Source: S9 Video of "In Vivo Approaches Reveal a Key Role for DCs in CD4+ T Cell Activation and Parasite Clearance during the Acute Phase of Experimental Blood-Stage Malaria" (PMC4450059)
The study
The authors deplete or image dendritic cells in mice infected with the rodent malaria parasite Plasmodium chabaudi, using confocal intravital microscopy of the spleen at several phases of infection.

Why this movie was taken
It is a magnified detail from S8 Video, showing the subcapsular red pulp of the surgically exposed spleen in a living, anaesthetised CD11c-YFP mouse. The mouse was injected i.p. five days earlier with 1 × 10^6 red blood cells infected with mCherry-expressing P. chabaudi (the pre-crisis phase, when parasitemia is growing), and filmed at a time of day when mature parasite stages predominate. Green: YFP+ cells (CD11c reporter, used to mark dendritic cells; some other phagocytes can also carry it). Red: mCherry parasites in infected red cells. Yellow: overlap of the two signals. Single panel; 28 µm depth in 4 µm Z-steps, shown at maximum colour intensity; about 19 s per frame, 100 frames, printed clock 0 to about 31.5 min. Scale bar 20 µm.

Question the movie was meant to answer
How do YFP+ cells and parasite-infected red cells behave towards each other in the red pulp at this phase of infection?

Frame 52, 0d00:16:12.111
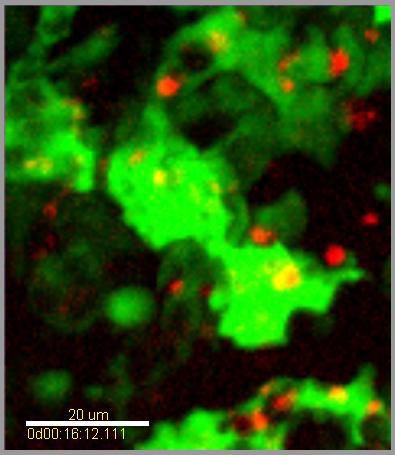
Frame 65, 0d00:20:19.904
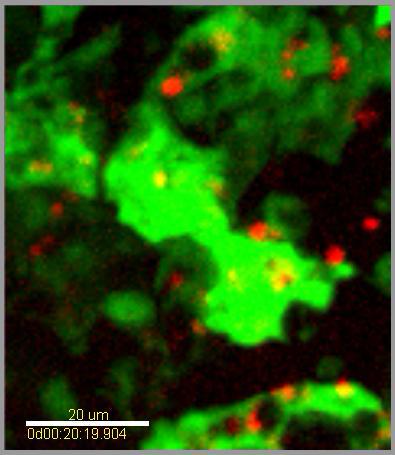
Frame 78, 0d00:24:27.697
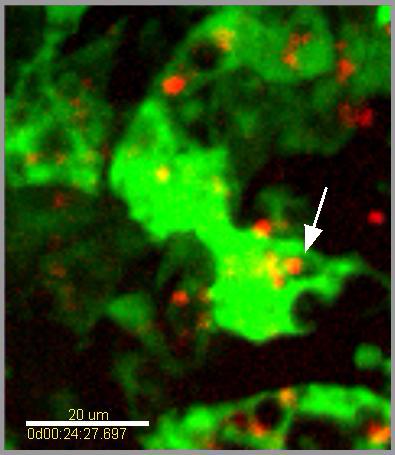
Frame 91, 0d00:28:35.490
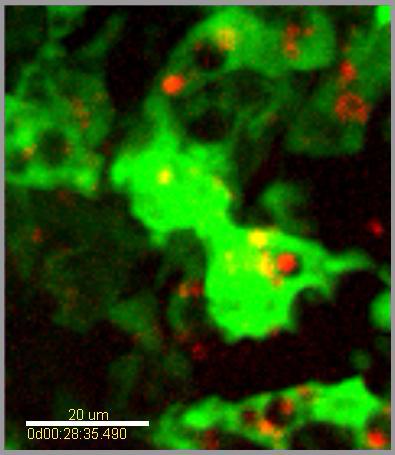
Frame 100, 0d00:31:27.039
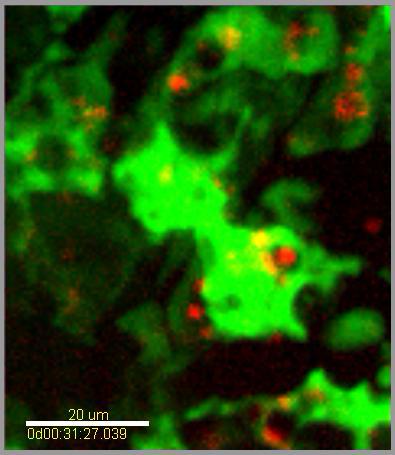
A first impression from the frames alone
Infected red cell is carried inward along an arm that does not retract, as if surfing on it. Frames: between about 20.3 and 24.5 min the mCherry body travels roughly 6-7 µm from the arm's tip to the notch at its base, while the arm's tip stays about equally far from the cell body. Pull by simple shortening of the arm would have brought the tip in too. Inference: the red cell is moved over the surface by retrograde actin flow coupled to receptors, at about 1.5-2 µm/min. Established: filopodial or surface surfing of cargo is known from cultured phagocytes, but is seldom seen in a living organ. The alternative is that the dim membrane fold, or an unlabelled cell, pushed it.

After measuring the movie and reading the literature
Spleen cell draws one infected red cell inward
In one cell in a living mouse spleen, a malaria-infected red cell that had stayed beside the cell's arm for about 20 minutes moved about 8 µm inward in about 5 minutes and ended up surrounded by the cell's signal, while the arm did not shorten.

This is one event in one cell, with no independent repeat in the four other movies opened. The tests that would name the force, a 3D track and an actin or membrane marker, cannot be run on these projected movies.

What is seen is firm. Between frames 64 and 80 an infected red cell's mCherry body moves 8.0 µm inward, at 1.79 ± 0.05 µm/min, while the arm's tip stays put or advances slightly (+0.2 to +0.4 µm/min). Drift is at most half a pixel in that window. A blind search picked out only this track among 32 and found the event again in the wider S8 field.

The first reader's account needs narrowing. Earlier, the arm did withdraw by about 3 µm while the parasite came in about 5 µm, so the steady arm is only the last phase. Nor is a firm prior grip shown: in frames 34-46 the labelled arm lies about 3 µm from the parasite or is not found beneath it, a gap that the unlabelled red cell could fill. And the cargo is not simply riding outside. From frames 68-70 YFP rises around it and a dark pocket travels with it; from frame 76 green surrounds it in projection. Its red signal dips in mid-transit, suggesting a change of depth, but one of two control bodies also fluctuates.

The simplest account is phagocytosis at the arm with the forming phagosome drawn into the cell body (about 0.65). The speed matches inward transport of 3 µm phagosomes in cultured macrophages (2.3 µm/min) and equally actin-driven surface transport (about 2.8 µm/min), so it cannot identify the motor. Surface surfing is possible for the first few frames and is untested. A second red body on the same cell was surrounded with little lateral travel, so inward conveyance is not a general feature of uptake even here.

The source paper presents this very cell as phagocytizing an infected red cell (Fig 5A-B, S9, S10). The passages read give no track, speed or arm behaviour. The nearest paper opened shows living zebrafish microglia forming phagosomes at branch tips and carrying them to the cell body. In S8, eight other candidate movements viewed were mixed: two ended within YFP signal, two approached an edge, two ended outside and two were ambiguous.

What remains as new is modest: a measured example in spleen in which inward movement accompanies engulfment and is uncoupled from arm length for about five minutes.

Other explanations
1. Outside-surface surfing by retrograde actin flow, engulfed only at the base (about 0.17). For: the body lies mostly outside the bright outline until about frame 68, the tip does not come in, and the speed fits. Against: green rises and a pocket appears from frames 68-70, so most of the path is already in, under or over YFP signal. Untested: no actin marker.

2. Arm retraction pulls the cargo (about 0.03 for frames 64-80). Against: tip slope is zero or outward. It may have contributed in frames 1-56, when the tip came in about 3 µm.

3. Cell membrane flows outward over a nearly stationary cargo (about 0.05 alone). Against: the body moves 8 µm in image coordinates with at most 0.5 px drift. Membrane growth over it may contribute.

4. Passage at another depth, pushed by an unlabelled cell or flow (about 0.10). For: possible depth change at frames 69-74, the gap between body and arm in frames 34-46, and free-moving red bodies in S8. Against: the dark pocket moves with the cargo and it stays within the cell for the last 6 min.

5. Drift, splice or tracking artefact: rejected for the movement. Green saturation does limit reading of the membrane.

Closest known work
Nearest: PMC9674339 (opened by keyword). Living zebrafish microglia form phagosomes at the tips of long branches and then transport them to the cell body. Same: in vivo, cargo taken on an extension and carried to the body. Differs: apoptotic neurons, brain, labelled membrane and cytoskeleton, many events. Left as new here: a single measured example in mouse spleen with an infected red cell and an arm that keeps its length.

PMC4450059 (source, opened): reports the same event as phagocytosis.

PMC5719076 (opened): 3 µm phagosomes move persistently inward at 2.3 µm/min, dynein-dependent, in culture.

PMC5299216 (opened): surface beads move at 46.6 nm/s with actin flow in fibroblasts.

PMC2518865 (opened): virus moves outside along protrusions by actin retrograde flow in HeLa cells; 55 nm cargo.

PMC7948798 (opened): red cells taken up by macrophages by rapid cup (2-3 min) or slow sinking (10-25 min), in vitro.

PMC3791455 (opened): macrophage filopodia hold bacteria for up to 40 min before lamellipodial uptake, in vitro.

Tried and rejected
Whole-frame drift as the cause (at most 0.5 px in the main window). Arm shortening within frames 65-80 (slope not inward). General motion of all parasites (1 of 32 tracks exceeds 4.5 µm). Second red body on the same cell as a repeat: surrounded by green from about frame 85, but only about 1 µm lateral travel in x. S8 hits as repeats: mixed directions, none tested for a fixed arm. S2 as a negative control: too few tracks. Red-intensity dip as proof of depth change: one of two controls also varies. Knob-on-arm tracking after about frame 74: the tracker jumps to another spot, so it was not used. S10 side views: could not give the body's depth relative to the arm.

